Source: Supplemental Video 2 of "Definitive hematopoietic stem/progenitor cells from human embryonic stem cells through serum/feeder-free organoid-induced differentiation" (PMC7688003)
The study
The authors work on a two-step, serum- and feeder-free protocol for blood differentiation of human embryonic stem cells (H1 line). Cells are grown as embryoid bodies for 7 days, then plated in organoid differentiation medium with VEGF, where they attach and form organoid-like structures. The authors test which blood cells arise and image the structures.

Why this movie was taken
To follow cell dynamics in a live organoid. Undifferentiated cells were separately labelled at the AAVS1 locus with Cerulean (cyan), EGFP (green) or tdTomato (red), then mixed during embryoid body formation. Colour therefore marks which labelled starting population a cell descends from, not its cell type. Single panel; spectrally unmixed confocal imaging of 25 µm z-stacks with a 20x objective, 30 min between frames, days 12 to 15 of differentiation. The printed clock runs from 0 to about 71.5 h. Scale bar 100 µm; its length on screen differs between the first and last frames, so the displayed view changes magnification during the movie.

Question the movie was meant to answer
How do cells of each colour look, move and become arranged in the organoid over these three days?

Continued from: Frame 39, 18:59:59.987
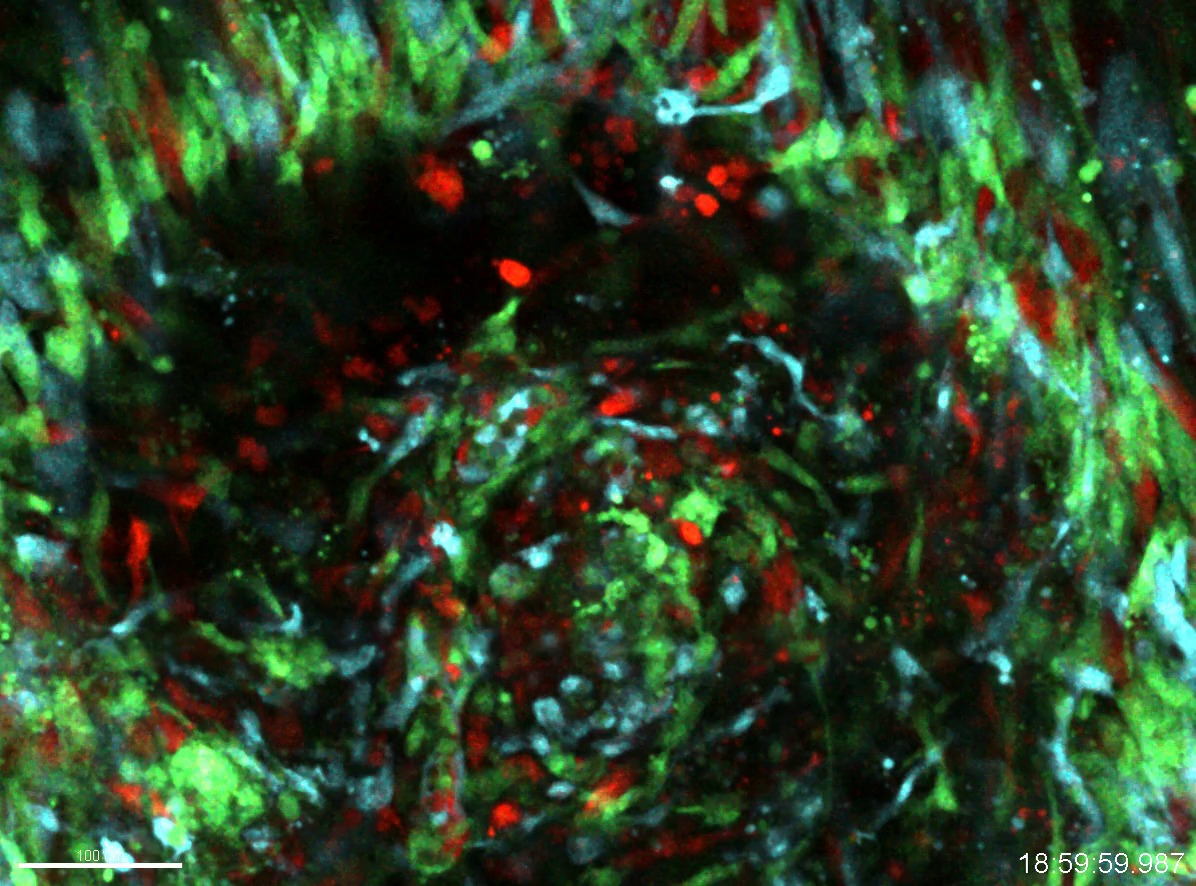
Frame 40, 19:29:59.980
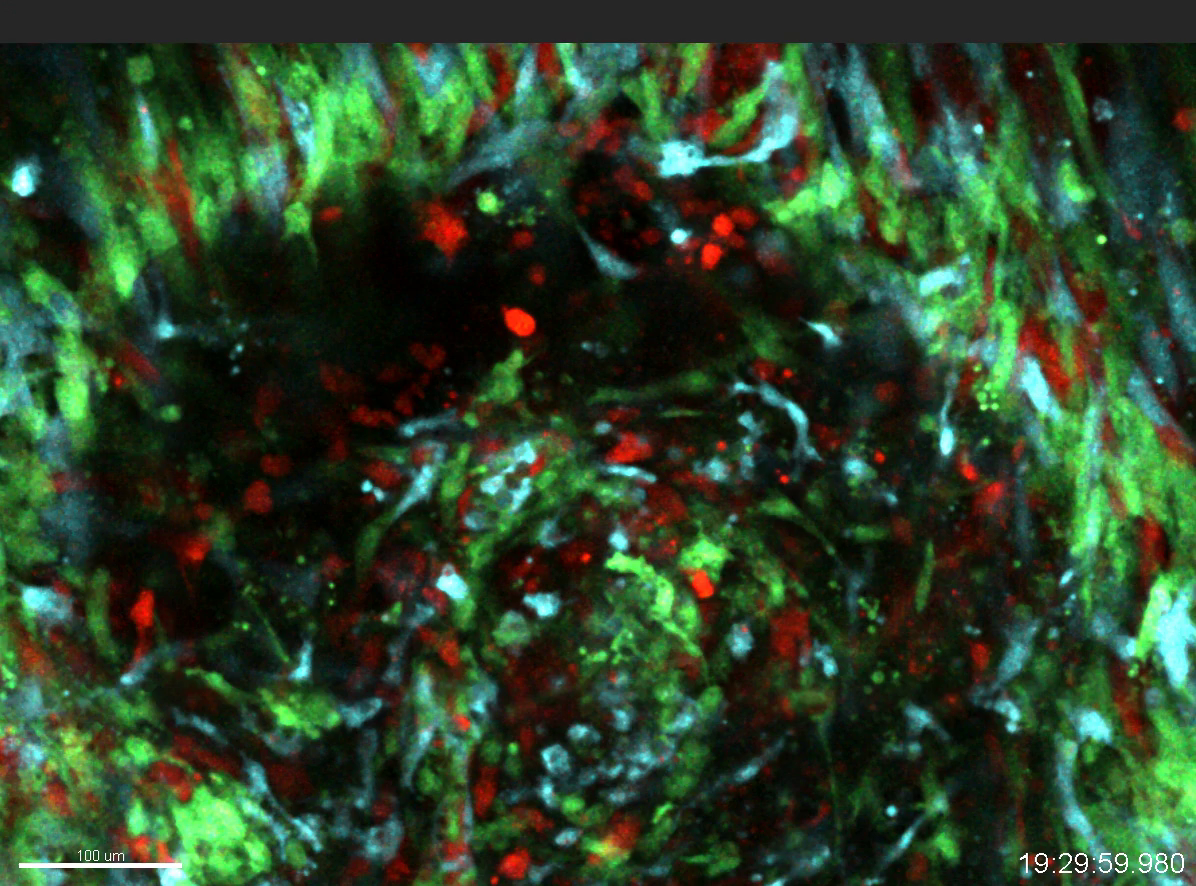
Contacts between cells in the looser zone are still brief, while core and collar hold their arrangement; the whole field shifts again, which is not tissue migration. At the core's rim, the long Cerulean cell withdraws its far end and no longer reaches the mixed Cerulean and EGFP cluster, so that contact lasted about half an hour. This suits a mesenchymal-like cell probing its surroundings better than a stable junction. Above the core, the EGFP cell's tapered process becomes blunt and still stops just short of the compact tdTomato cell.

A small, tapered Cerulean cell appears between core and collar where none was visible, probably entering the slice from above or below. At the collar's inner edge nearby, a Cerulean cell becomes teardrop-shaped with a thin tail, as a crawling cell may, and a branched one compacts. The EGFP beads remain clustered with no cell re-forming, which supports apoptotic fragmentation and suggests neighbours have not yet cleared them.

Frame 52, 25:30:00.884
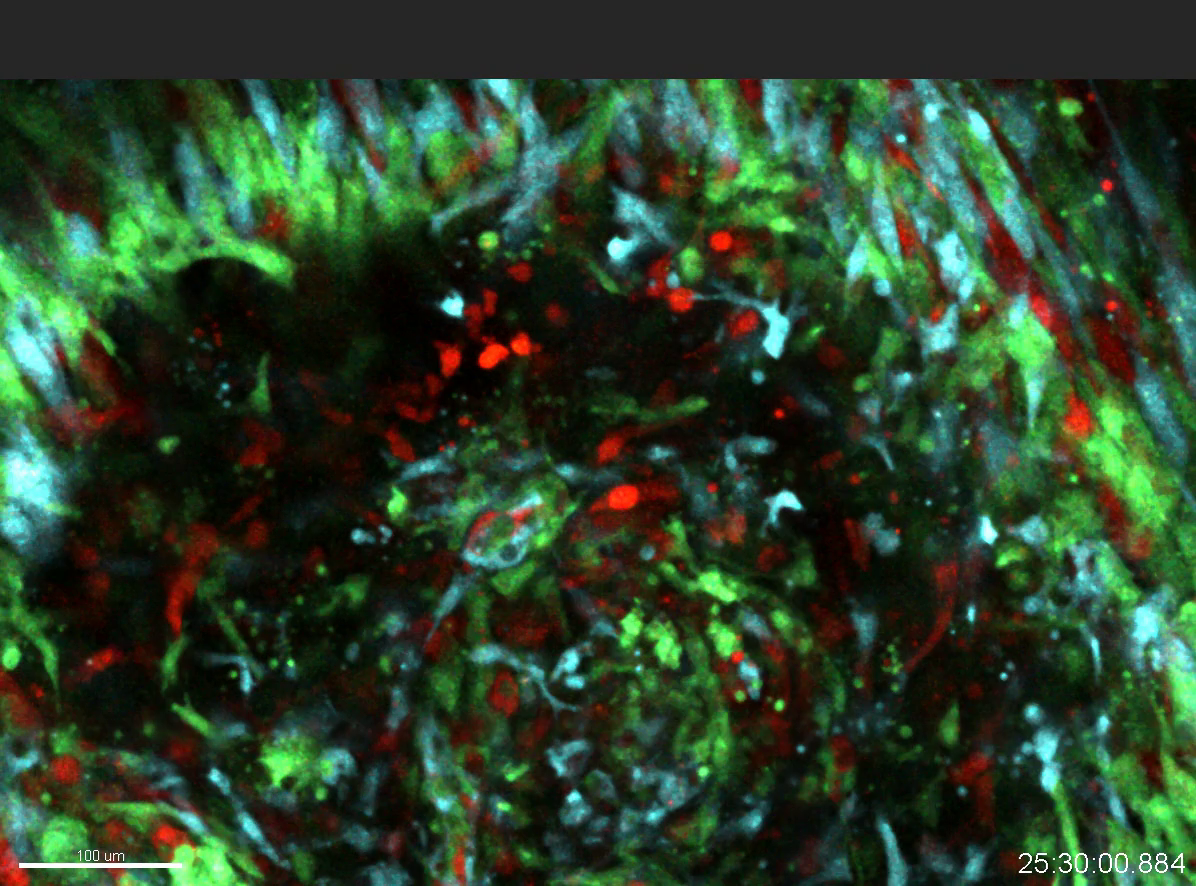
Collar and core persist, but a collar cell has taken up a new shape that it holds for hours and a cell in the looser zone has probably divided. At the collar's inner edge, a tapered EGFP cell spreads sideways within about 2 h into an arch over a rounded dark space, holds that shape and later seems joined to collar cells on both sides. It is probably stretched between adhesions under tension; the space could be a fluid-filled cavity or unlabelled material.

Above the core, the compact tdTomato cell rounds up by 22.5 h and is replaced by two adjoining smaller cells at 23.5 h. They persist, favouring division over fragmentation; a third nearby by 25.5 h may have moved in.

The small Cerulean cell between core and collar enlarges, branches, compacts, then extends thin processes toward round tdTomato cells, supporting entry into the slice. At the core's rim, Cerulean and EGFP cells curve around tdTomato cells in an oval nest, a mixed-origin arrangement; a vessel is possible, but no lumen is clear.

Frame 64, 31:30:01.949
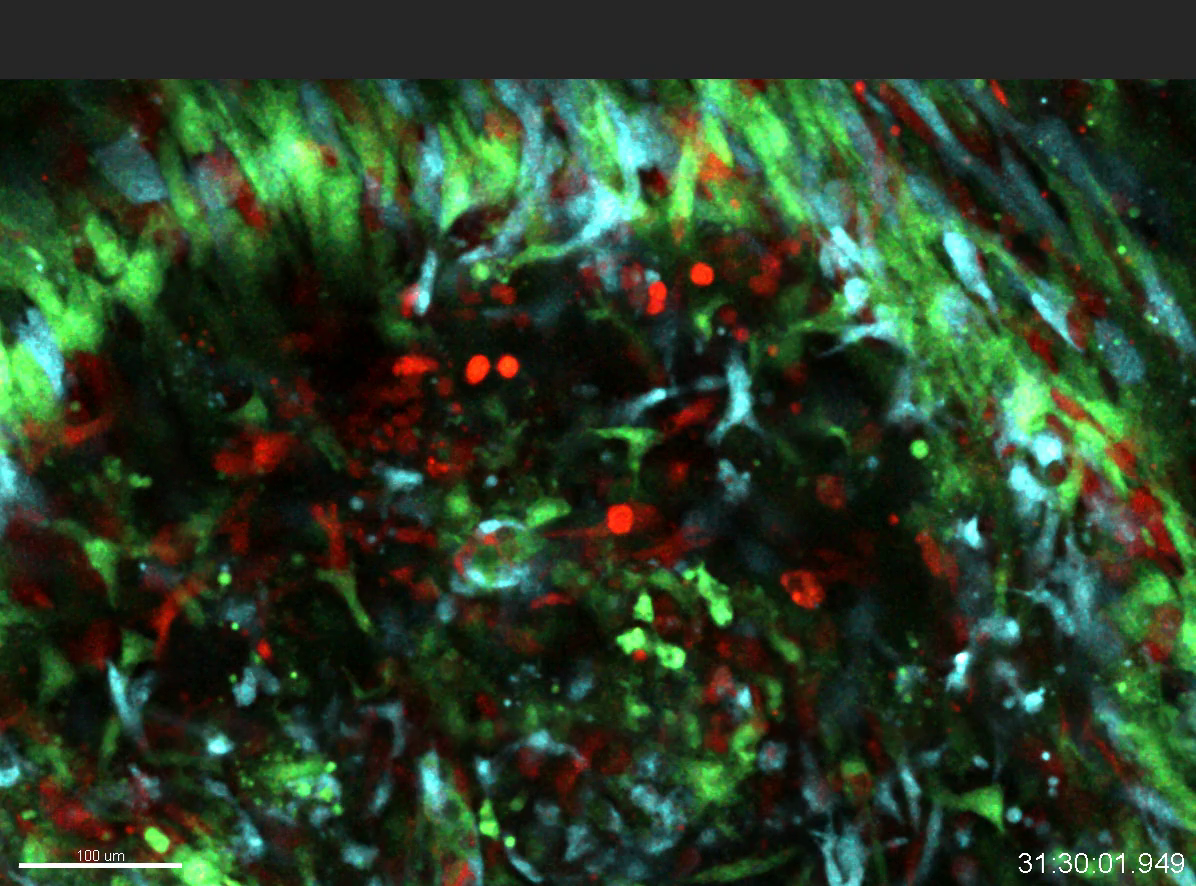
Cells beside the core are probing, turning and forming a longer-lasting contact, while the collar persists and the core starts to thin. The branched Cerulean cell keeps thin processes toward the round tdTomato cells until about 28.5 h, then withdraws them, curves and re-extends along a new axis by 31.5 h. From about 28.5 h it appears joined to a second Cerulean cell that emerged nearby. About 3 h of apparent contact outlasts earlier ones, perhaps through stronger adhesion or shared matrix, but shows no lumen or proven junction.

The EGFP arch at the collar shortens to a rod by 28.5 h and is gone by 29.5 h. On the far collar, a Cerulean cell bends over another dark space by 30.5 h and still borders it at 31.5 h, reaching further along its edge, probably similar remodelling under tension.

Several round tdTomato cells last all 6 h without fragmenting, which favours living, perhaps blood-like cells over dying ones. The mixed-origin nest becomes a rounder ring, its Cerulean rim still enclosing other cells. In the core behind it, the area without labelled cells grows from about a third to nearly half, as cells flatten, leave or sink below the slice.

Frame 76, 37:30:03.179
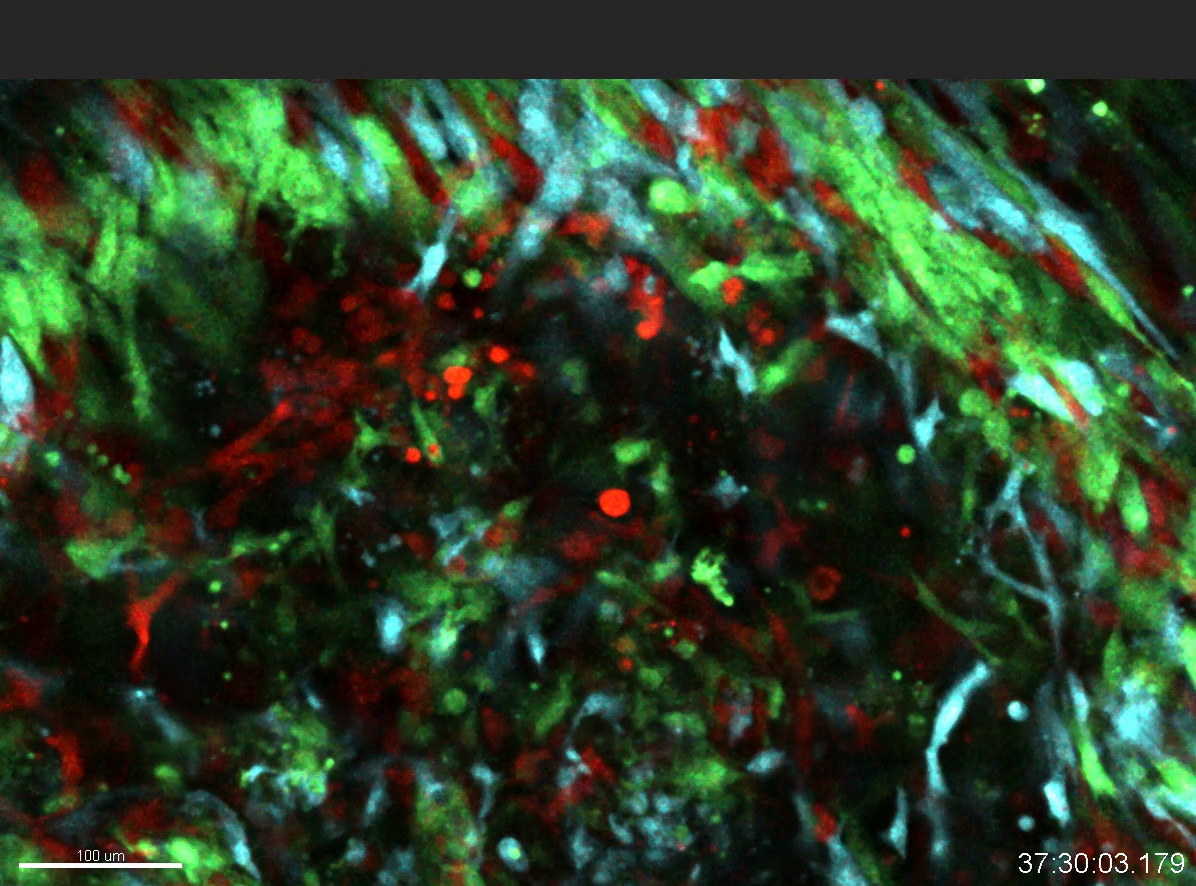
Cells inside the collar are extending into linked strands while older groupings, including the core, loosen. Along the far collar's inner edge, compact or blurred Cerulean cells are replaced from about 34 h by thin branched ones, which by 37.5 h seem joined into an open mesh. Stromal cells stretching between adhesions could do this; VEGF makes endothelial cords plausible, but there is no lumen or endothelial marker. On the core's other side, tdTomato cells form long, crossing strands, and round tdTomato cells also accumulate between core and collar, by division or by moving in. About half of the core's area now lacks labelled cells.

In the collar, a large EGFP cell rounds up at 34.5 h and is followed by two bodies at 35 h that re-spread by 36 h, probably a division. Below the mesh, a bright Cerulean cell arches and is replaced by two bodies by 34.5 h without rounding first, so two overlapping cells parting is as likely; one then stretches into a spindle. The Cerulean pair beside the core has separated by about 35 h, so that contact was temporary. The nest's rim breaks up by 36.5 h, after at least 10 h. Nearby, several EGFP bodies give way to one ragged body, through death, merging or exit. A large round tdTomato cell persists intact.

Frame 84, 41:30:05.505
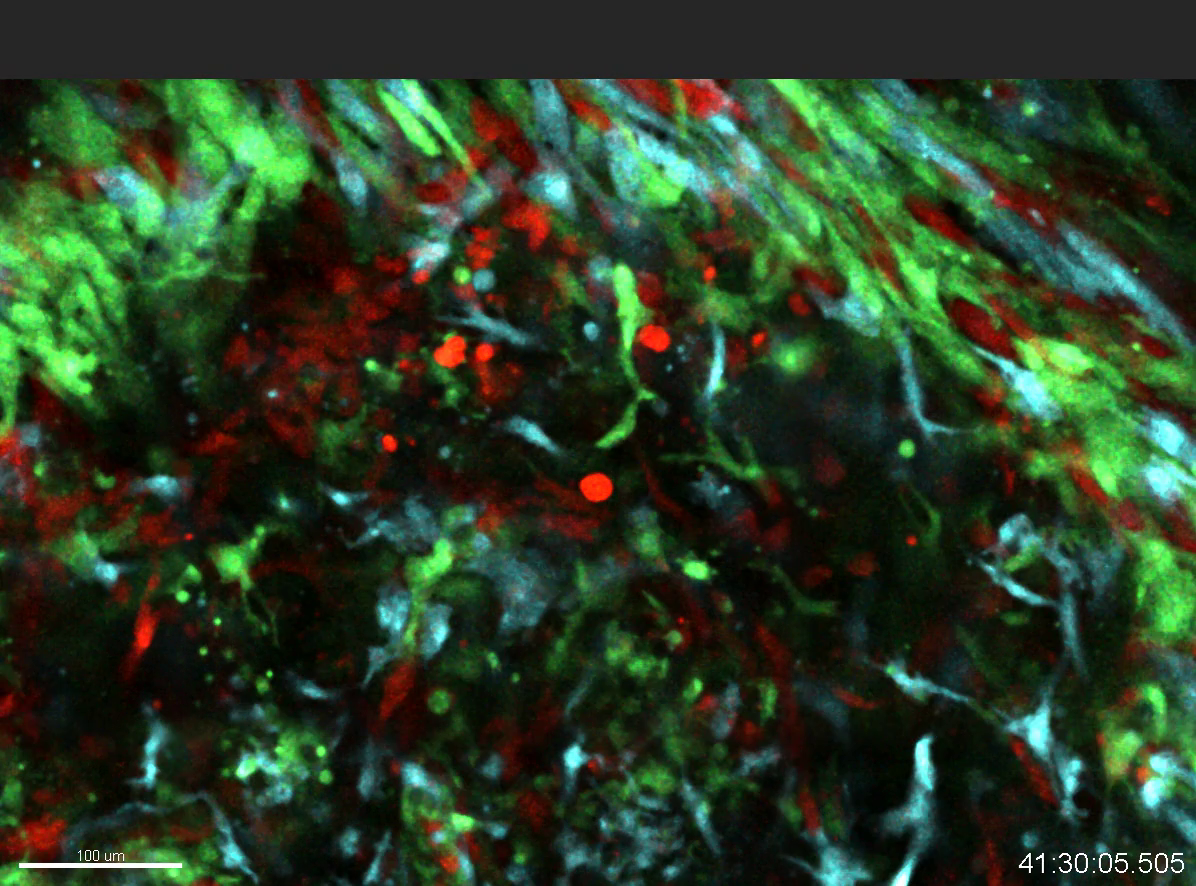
Cells are dividing, re-spreading and stretching across the looser zone; the collar persists, but the core keeps thinning, with more than half its area now empty of labelled cells. Beside the collar's inner edge, a spread EGFP cell is round at 39 h, two-lobed at 39.5 h, and by 40 h is a compact body next to a spread one; at 40.5 h two parallel spindles lie there. Mitotic rounding, cleavage and re-attachment of two daughters fits this order and timing well. On the outer collar, another EGFP cell is round for about half an hour, then replaced by a flatter streak.

Above the core, an EGFP cell branches at 41 h and by 41.5 h stretches into a long process that seems to reach another EGFP spindle. The Cerulean mesh loses its open form but keeps some links, while Cerulean cells below it form a new apparent bridge. Such turnover fits motile stroma better than a stable endothelial network.

In the collar, the broad EGFP sheet separates into narrower spindles with tdTomato cells between them, so mixing continues. The ragged EGFP body becomes smooth and compact, which weakens the earlier suggestion of death.

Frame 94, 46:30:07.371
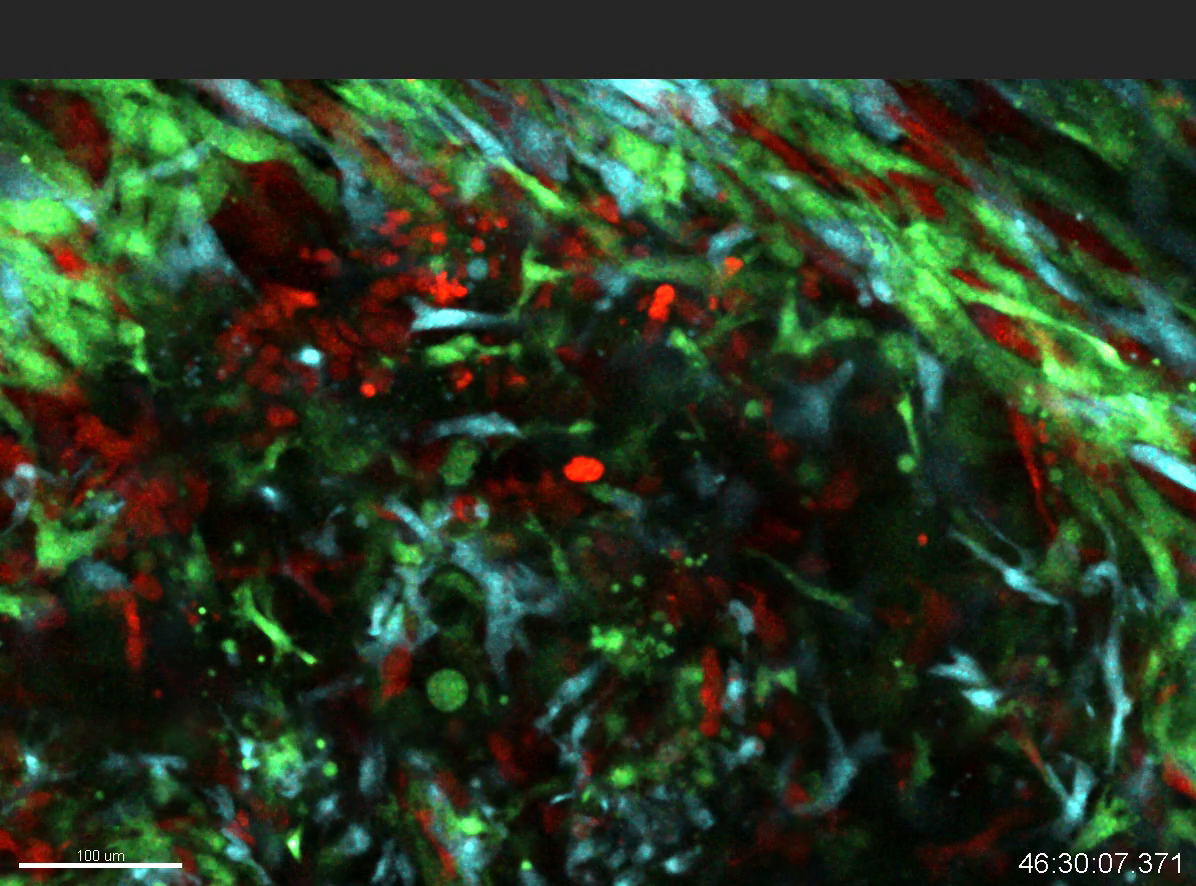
Cells at the collar's inner edge have organised around a smooth-sided space that lasts at least 3 h. By 43–44 h, EGFP and Cerulean cells border it, the Cerulean one spreading a broad foot, while a tdTomato cell flattens along its core-facing rim. Faint tdTomato signal then fills the space, so it may hold a large, thin or deeper tdTomato cell rather than fluid; a lined cavity remains possible, but no endothelial marker tests that.

Near the far collar, the Cerulean bridge is lost as a cell rounds up by 44.5 h and becomes two-lobed at 45 h, which suggests division. A smaller Cerulean cell already lay beside it, however, so the two adjoining bodies at 46.5 h need not be its daughters.

Death probably continues alongside. The smooth EGFP body at the core's rim, the one that was ragged earlier, turns to tiny beads between 43 and 43.5 h, so fragmentation is again favoured. A second EGFP body in the core breaks into beads by 45.5 h.

Above the core, the long EGFP cell retracts into a tripod by 44 h, then shrinks from view by 46 h, so its contact was also brief. The large round tdTomato cell is lobed at 42.5 h and smooth again by 43 h: a transient bleb, not death.

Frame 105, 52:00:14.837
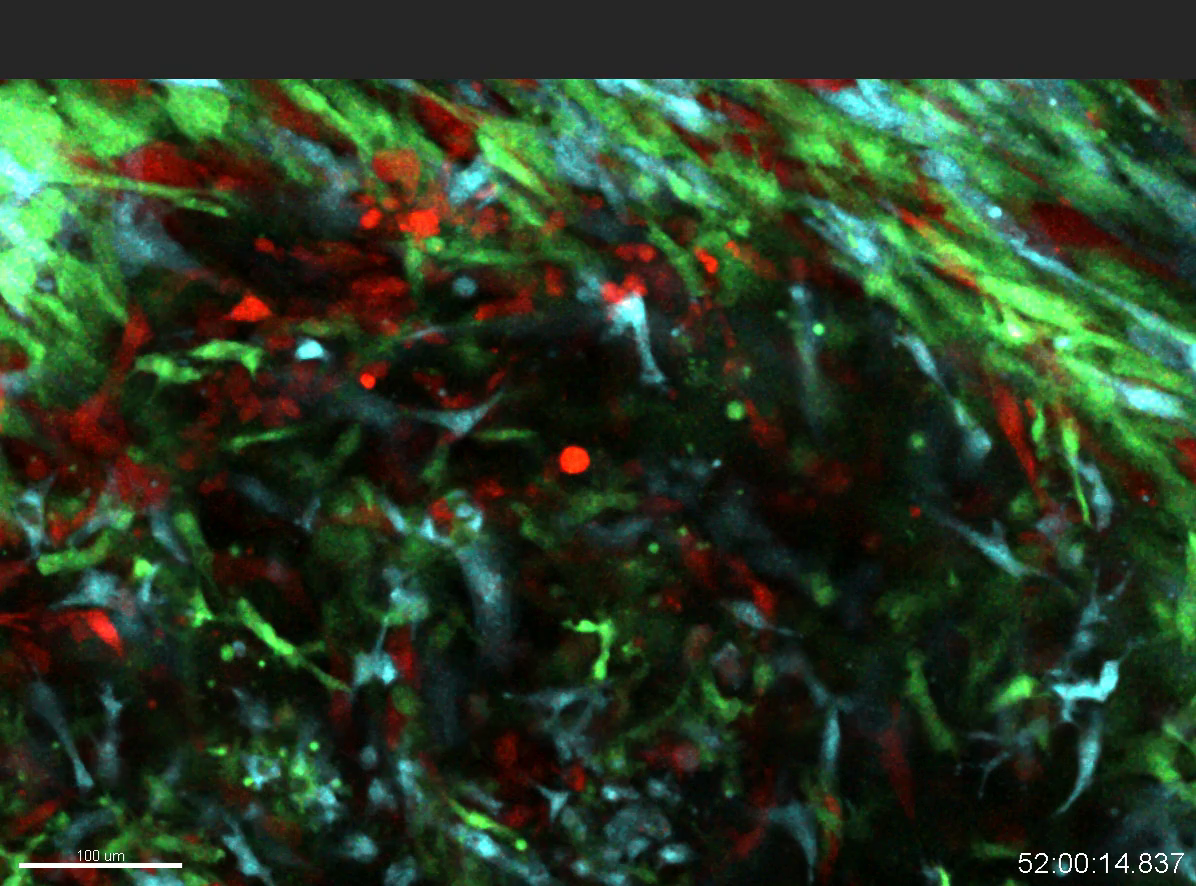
Cells at the collar's inner edge are re-spreading across the former smooth-sided space and into the looser zone; the collar persists, but the core is no longer a dense body, with roughly 70% of its area free of labelled cells. The faint tdTomato signal retreats toward the collar by about 50 h as an EGFP cell extends a long process across the space, reaching much of its width by 52 h. The Cerulean foot holds its place. This fits a thin tdTomato cell withdrawing better than a stable lined cavity. Nearby, an EGFP cell sends a forked process coreward at 48.5 h, then compact linked EGFP bodies lie there, probably a cell leaving the collar. A tdTomato process reaches the collar by 50 h and stays.

Above the core, a Cerulean cell emerges against a bright tdTomato pair from about 49.5 h and stretches away from it toward the core; small tdTomato pieces cap its blunt end by 52 h. Uptake of dying material is possible, but so is overlap.

Of the adjoining Cerulean bodies near the far collar, the smaller fades by 48–48.5 h and one remains, so division is still unproven. The large tdTomato cell stays round throughout without splitting, far longer than mitosis lasts.

